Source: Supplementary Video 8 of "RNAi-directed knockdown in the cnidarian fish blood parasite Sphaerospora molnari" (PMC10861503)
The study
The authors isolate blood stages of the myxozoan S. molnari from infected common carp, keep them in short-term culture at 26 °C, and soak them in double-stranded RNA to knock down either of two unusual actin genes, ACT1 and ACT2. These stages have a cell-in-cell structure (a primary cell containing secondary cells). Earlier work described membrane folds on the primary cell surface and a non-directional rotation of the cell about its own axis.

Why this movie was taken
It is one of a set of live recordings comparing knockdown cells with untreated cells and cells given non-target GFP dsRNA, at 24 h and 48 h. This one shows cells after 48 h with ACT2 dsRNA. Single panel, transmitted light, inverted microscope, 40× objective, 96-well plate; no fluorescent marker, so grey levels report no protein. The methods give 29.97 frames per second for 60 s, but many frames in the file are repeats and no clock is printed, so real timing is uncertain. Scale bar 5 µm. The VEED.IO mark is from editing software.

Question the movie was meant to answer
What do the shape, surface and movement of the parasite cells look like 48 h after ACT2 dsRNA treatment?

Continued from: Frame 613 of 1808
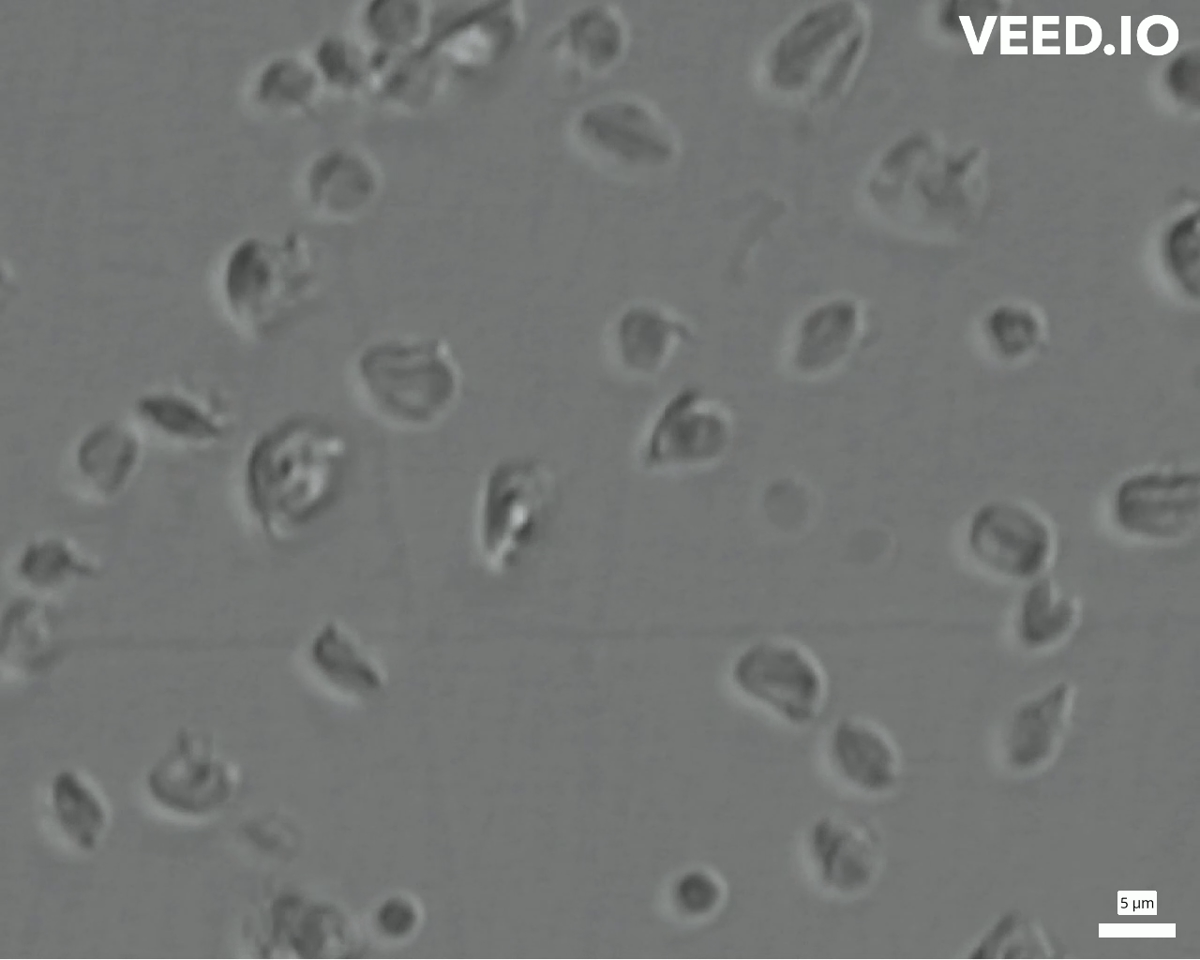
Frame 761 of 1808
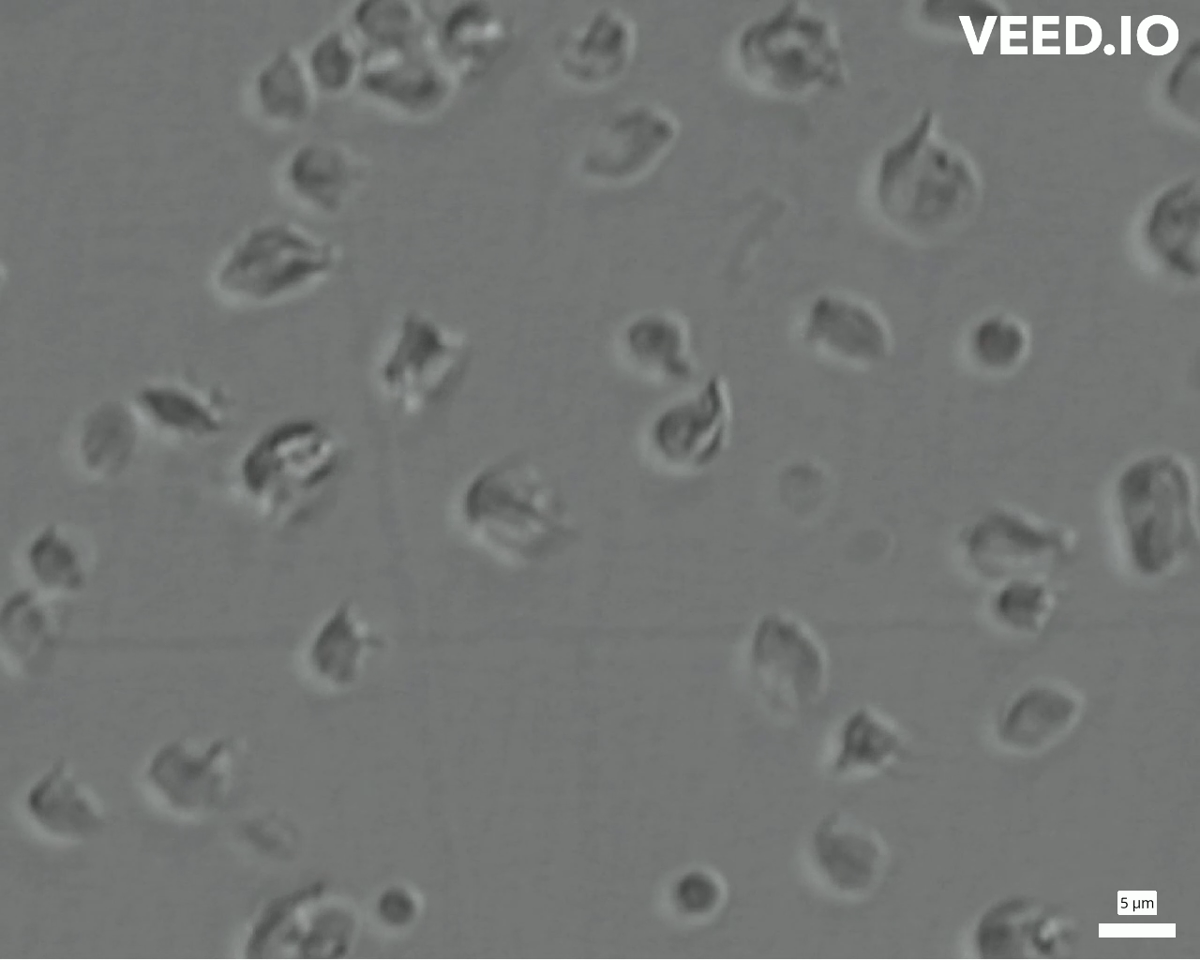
The parasites still tumble and refold in place, and some now gather their surface into single, larger projections. The formerly hooded cell passes from oval to vase-shaped, then shows a curved blade that remains, in changing orientations, on an increasingly compact body. The large angular cell near the upper edge loses its several fingers, shows spikes again, and ends round with one conical peak. Folds merging into one probably explain this, though a sheet seen edge-on could look similar.

The once-slow oval cell weakens the one-sided model: its margin becomes ragged and lobed, smooths into a wedge, then bears points on several sides. Protrusive activity is probably not confined to one fixed region.

A thin spindle-shaped cell at the left keeps its outline and orientation throughout, so an asymmetric shape does not guarantee motility. Its stillness beside tumbling neighbours argues that they turn actively, unless it is stuck to the plate. After ACT2 dsRNA, activity varies between cells without a field-wide decline.

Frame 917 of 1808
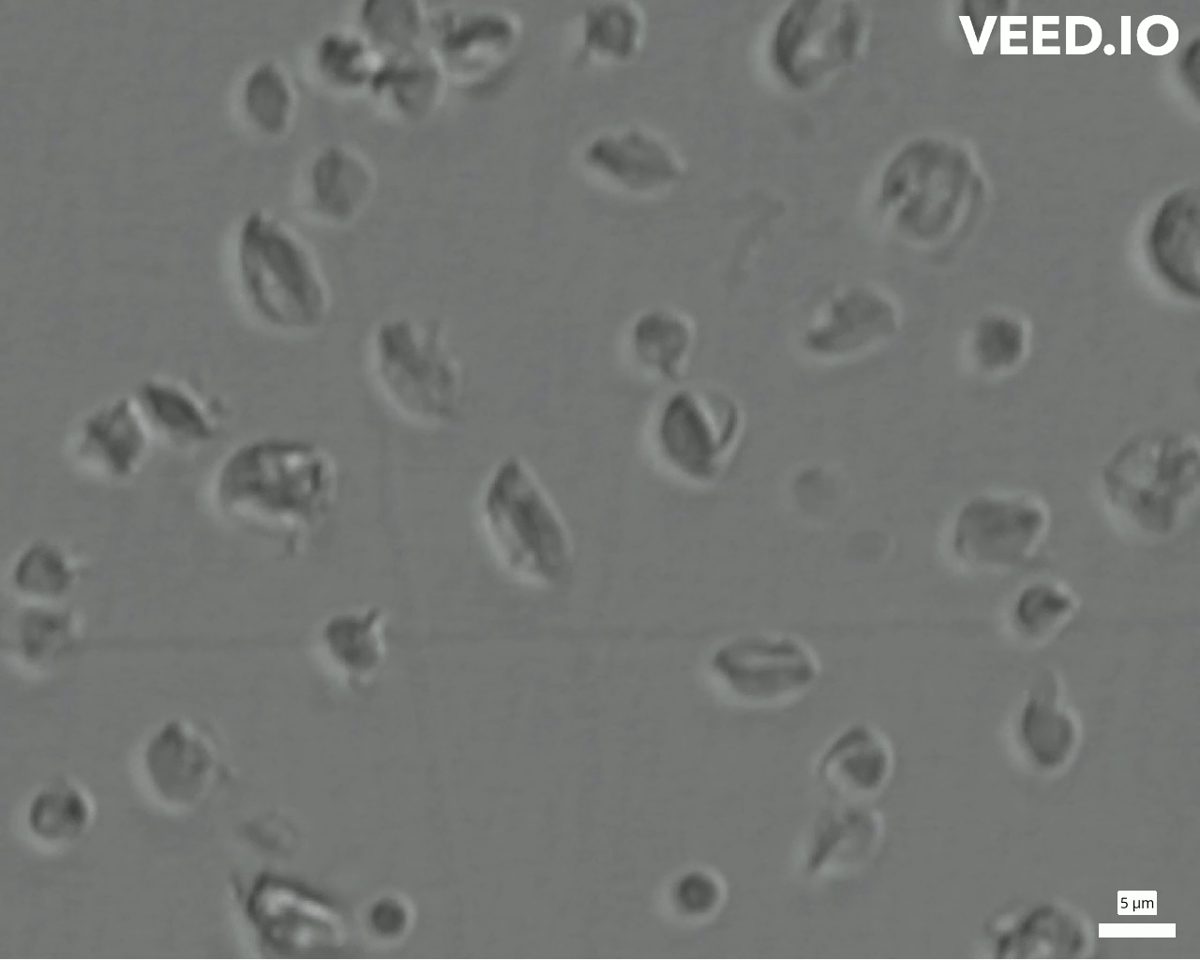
The parasites continue to switch surface states, and a cell that had just looked smooth bears points again. The pale, rounded neighbour of the still spindle cell turns angular, then star-shaped, briefly compacts and bears points once more, as it has on and off since the start. A smooth outline can therefore be a passing state or viewing angle, not a lasting loss of folds. The spindle cell keeps its shape beside it, so their contrast argues again for activity generated within each cell, unless the spindle cell is stuck to the plate.

The blade-bearing cell strengthens the sheet-like fold interpretation: its blade becomes a curved hook, then the rim of a cup, and finally one side of a V-shaped cleft. A flap swinging or turning around the body would probably look like this. The large cell near the upper edge loses its peak, becomes angular, then rounds up with a midline that soon disappears, more likely a fold than division, though boundaries between secondary cells are possible.

Two small, smooth round cells keep their shape. Actin-based remodelling probably still operates in most cells, through ACT1, residual ACT2 or both.

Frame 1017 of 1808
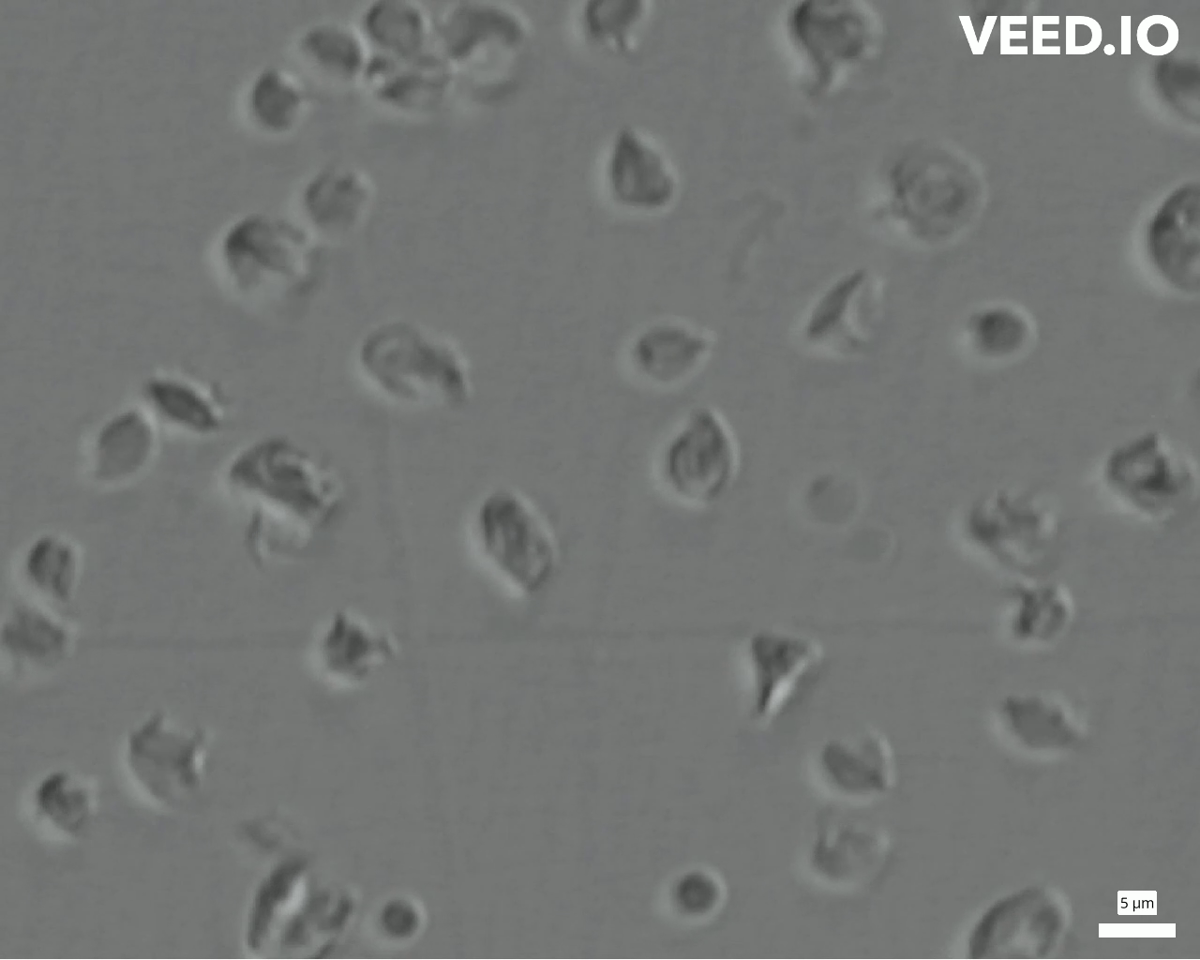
The parasites keep cycling between smooth and projecting states, and several return to a form they had just lost. A ridged elliptical cell in the lower right of the field becomes three-cornered, opens to a broad pale disc, narrows to a dense point, smooths into an oval, then turns three-cornered again. A small cell below the large folded one loses its spike, stays nearly smooth for much of the interval, and ends star-shaped. Turning could expose the same corners twice, but several spikes reappearing on a nearly smooth cell more probably reflects folds retracting and re-forming.

The large folded cell adds something new: a thin, pale loop now hangs from one side of its dense, ridged body. This is probably a membrane flap extended or turned into view, although a bleb from a stressed cell could look similar.

The blade-bearing cell, which was the half-moon earlier, continues its own sequence: its cleft opens into a hook and a cup, then closes into a teardrop with inner ridges, further supporting a mobile fold. The spindle cell and the two smooth, round cells barely change in shape, so activity after ACT2 dsRNA remains widespread but uneven.

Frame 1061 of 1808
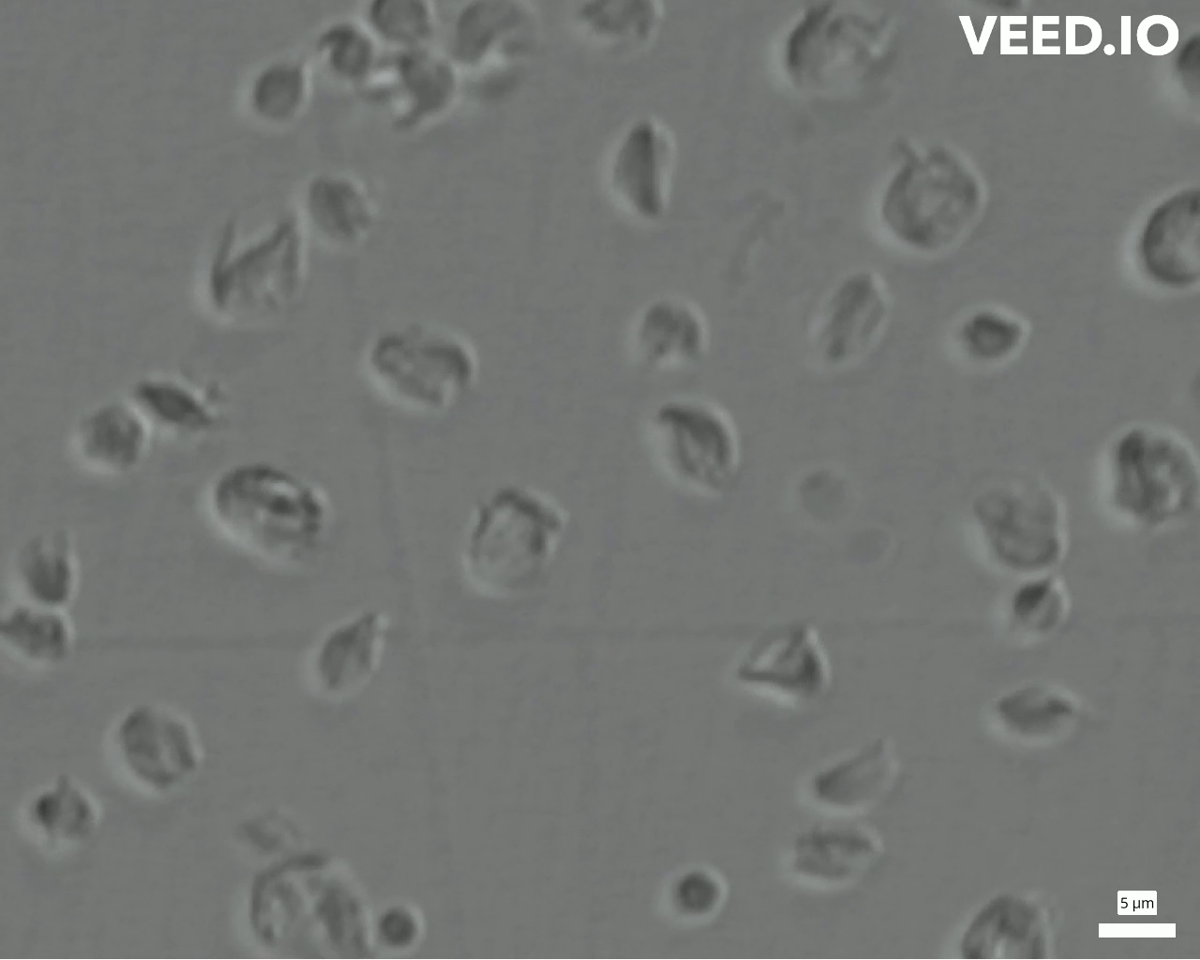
The parasites keep folding and unfolding their surfaces, and one of them now gives a direct view of rotation. The three-cornered cell opens through a wedge and a bent, pale form into a smooth ellipse crossed by one lengthwise ridge, and this ridge, still recognisable, then swings through roughly a quarter turn within about 12 frames, 0.4 s if the nominal rate holds. The ellipse next becomes bilobed and three-cornered again, so the cell both turns with its fold intact and refolds.

The large folded cell makes a bleb less likely. Its pale loop first becomes a ragged lower margin, then disappears as the cell rounds into an oval with shifting inner ridges. A membrane flap folding back against the body fits this best, though it could have turned out of view and a bleb can also retract.

Near it, an oval cell holds much of its outline while a curved inner ridge fades and the surface becomes mottled, so folds probably move without the whole body turning over. Another cell tapers until its tip meets a small neighbour, then swings away with two horns; the neighbour barely moves, so any attachment was probably weak. The spindle cell and the two smooth, round cells remain inert.

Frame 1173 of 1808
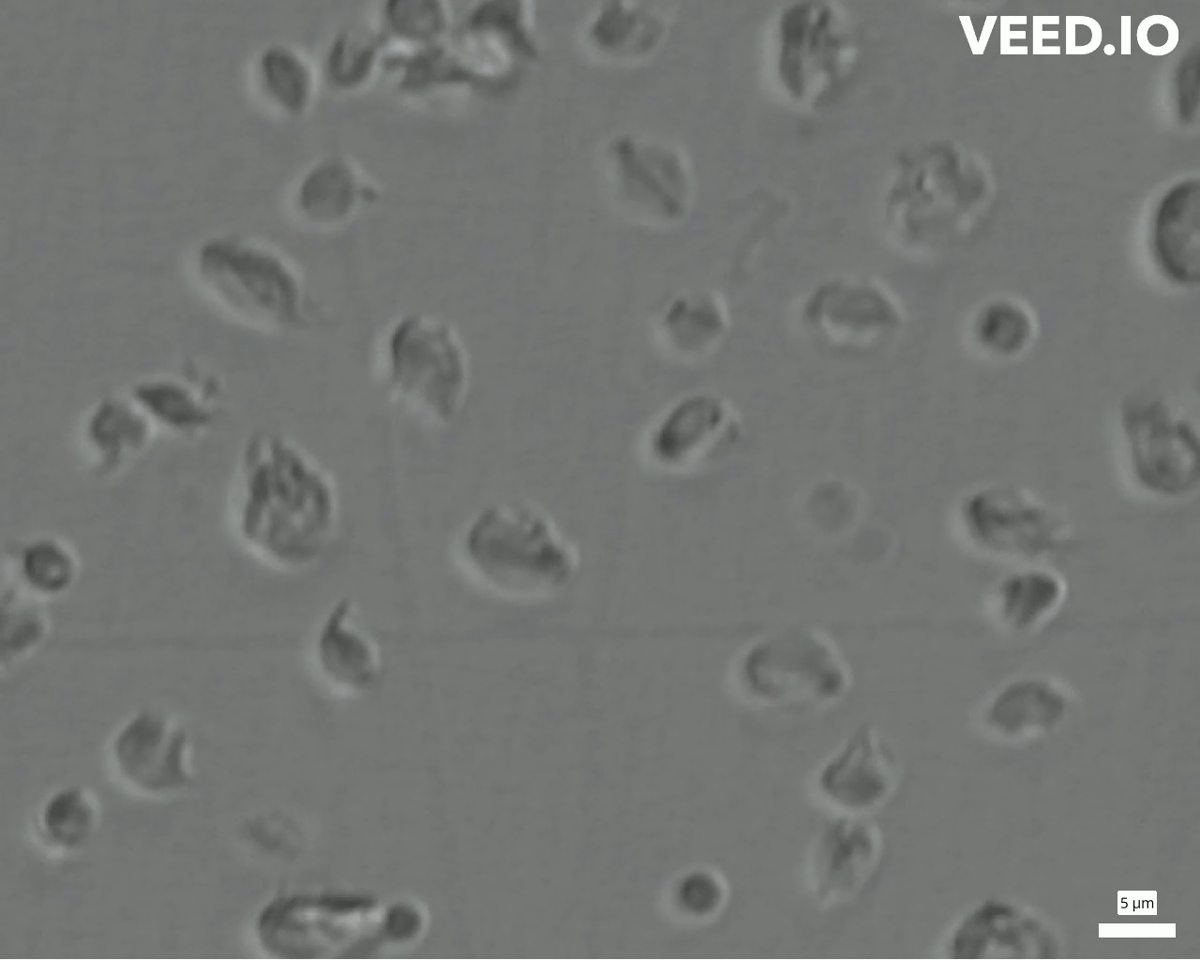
The parasites keep turning and remodelling in place, and the three-cornered cell shows how freely its form varies. It passes through a ridged ellipse, a pale oval, a narrow dense profile and a notched shape before ending smooth and indented, so neither its folds nor its viewing angle repeats in a fixed order.

The large cell beside the inert round cell gives another sign of rotation: broad at first, it narrows upright, broadens again, then ends narrow along a nearly perpendicular axis. A flattened body turning irregularly fits this, although contraction could contribute. The mottled oval cell changes more at its edge: teeth merge or give way to one peak, which flattens before one end frays, suggesting folds reorganise as well as turn.

A small star-shaped cell draws out a thin tail and finishes nearly smooth and round, while another rounded cell gains a knobbed projection. Roundness again fails to mark lost motility after ACT2 dsRNA; the spindle cell remains inert.

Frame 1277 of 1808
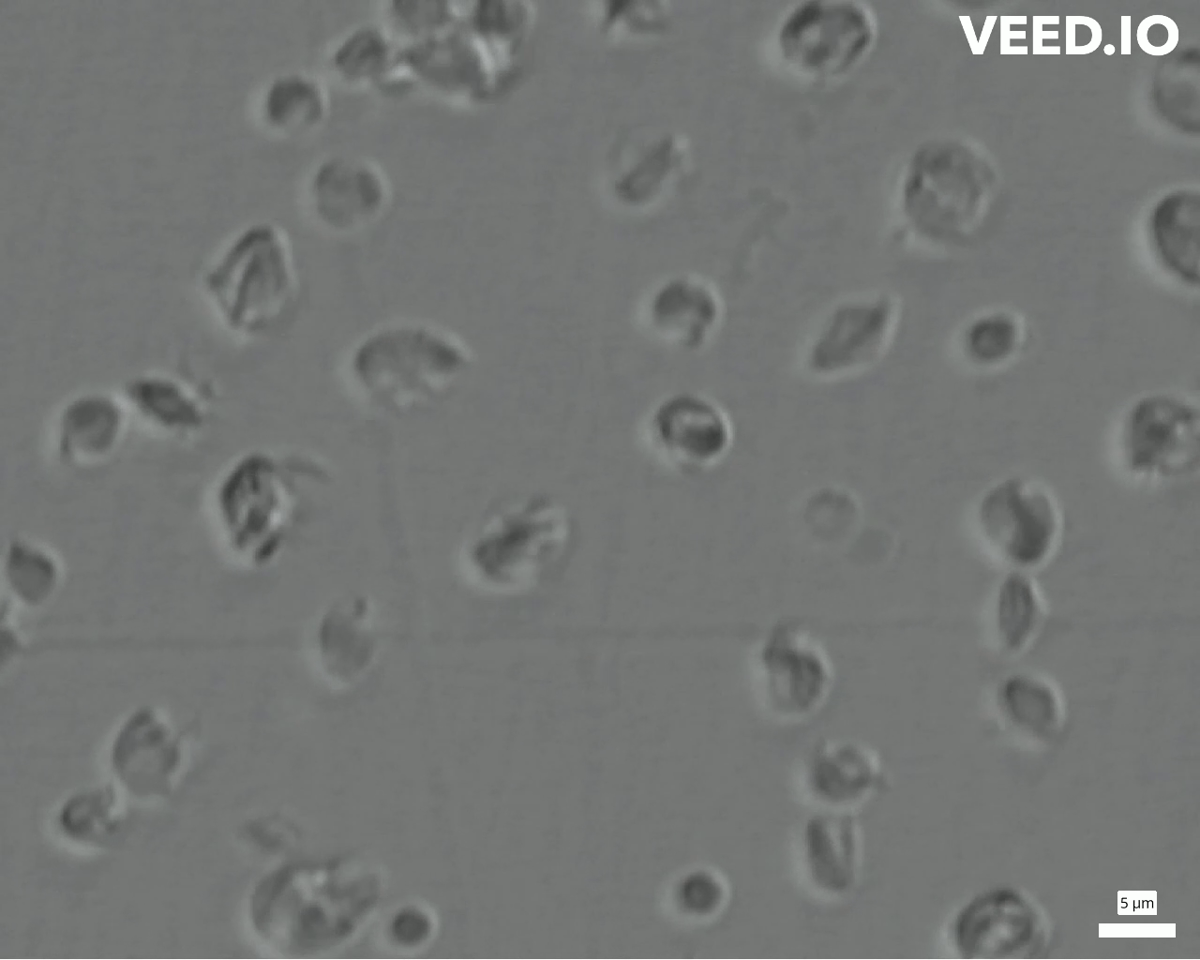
The parasites keep folding and turning in place, and the large folded cell now extends its longest, thinnest projection so far. Its ridged body narrows with a straight side, a slender process appears at one end, the body broadens to a pointed oval, and then a longer curved process emerges at the same end. A thin flap seen edge-on as the body turns could explain this, but so could repeated extension and retraction, probably actin-driven.

The cell above it passes from a spindle to a fan of converging ridges, then to a dense ball, a pale oval with one lengthwise ridge and an angular body with a V-shaped fold. So many ridge patterns suggest folds rearranging as well as rotation.

The large cell beside the inert round cell broadens, compacts and broadens again, repeatedly touching that neighbour without dragging it far, so their contact is probably incidental. The spindle cell's fine end processes stay put while active cells' projections change, so projections alone do not show motility. Remodelling after ACT2 dsRNA shows no decline here.

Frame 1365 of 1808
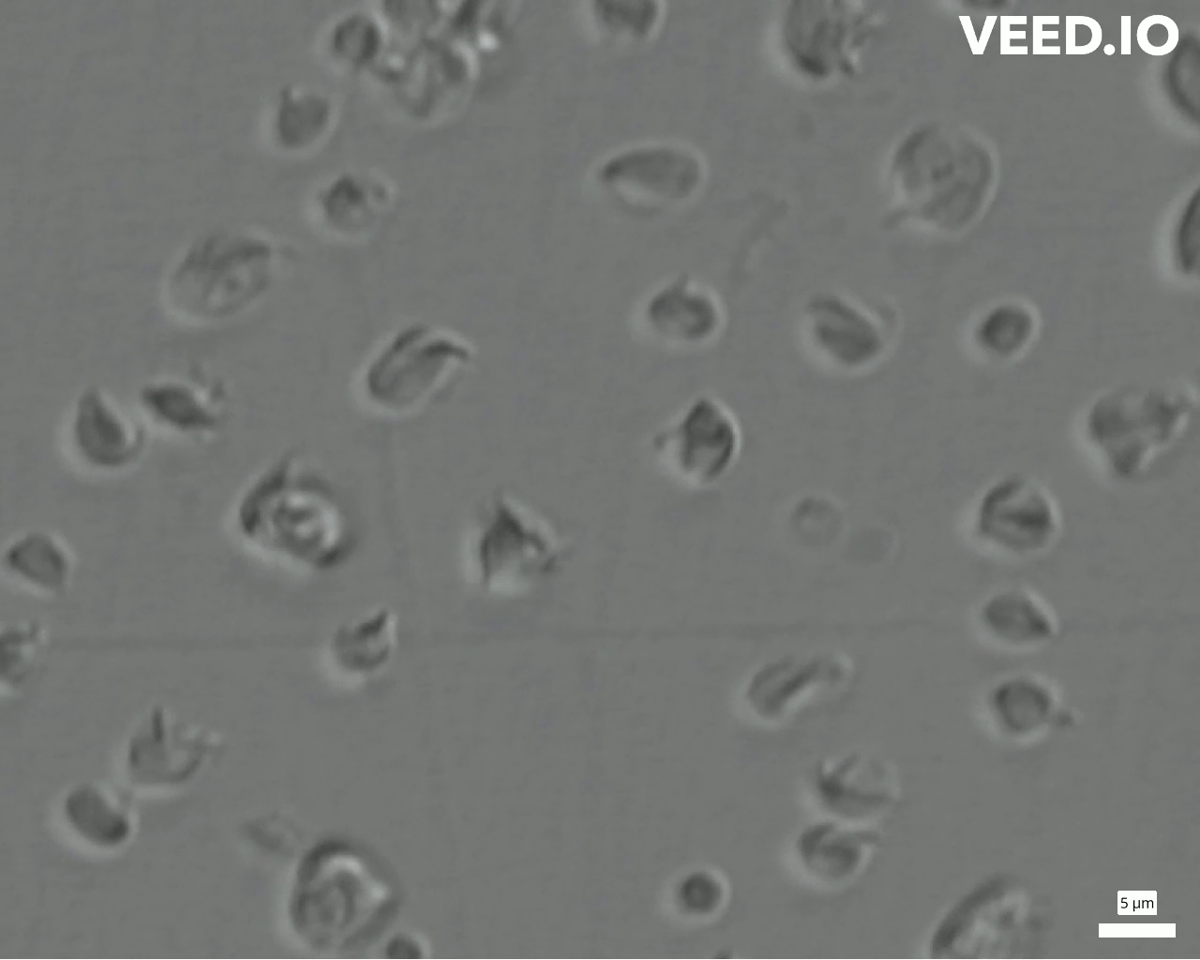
The parasites keep folding and turning in place, and the large folded cell makes its single long process look like only one arrangement of a changing surface. That process shortens along the oval body, several hair-fine projections then line one side, and the cell ends rounded with a small peak. Folds splitting into fine extensions, probably actin-supported, could explain this, though a pleated sheet might look similar edge-on. The ring now inside it could be a secondary cell or a cup-shaped fold seen face-on.

The large cell beside the inert round cell gives a better candidate secondary cell: seen face-on, it holds a round body about 2.5 µm across with a dark centre, probably a nucleus, which keeps its outline briefly as the cell turns.

A cell near the upper edge gives strong evidence for a flattened body: it thins from an ellipse to a rod, then opens through a triangle to a smooth teardrop. The central cell, crumpled at first, smooths to an oval, then abruptly becomes spiky again.

The inert neighbour shifts outward by about 2 µm, partly while the large cell touches it. Contact may push it, but it also jitters as a free 3 µm body would by diffusion, and the distant inert cell, which does not jitter, is probably stuck. Activity after ACT2 dsRNA continues undiminished here.

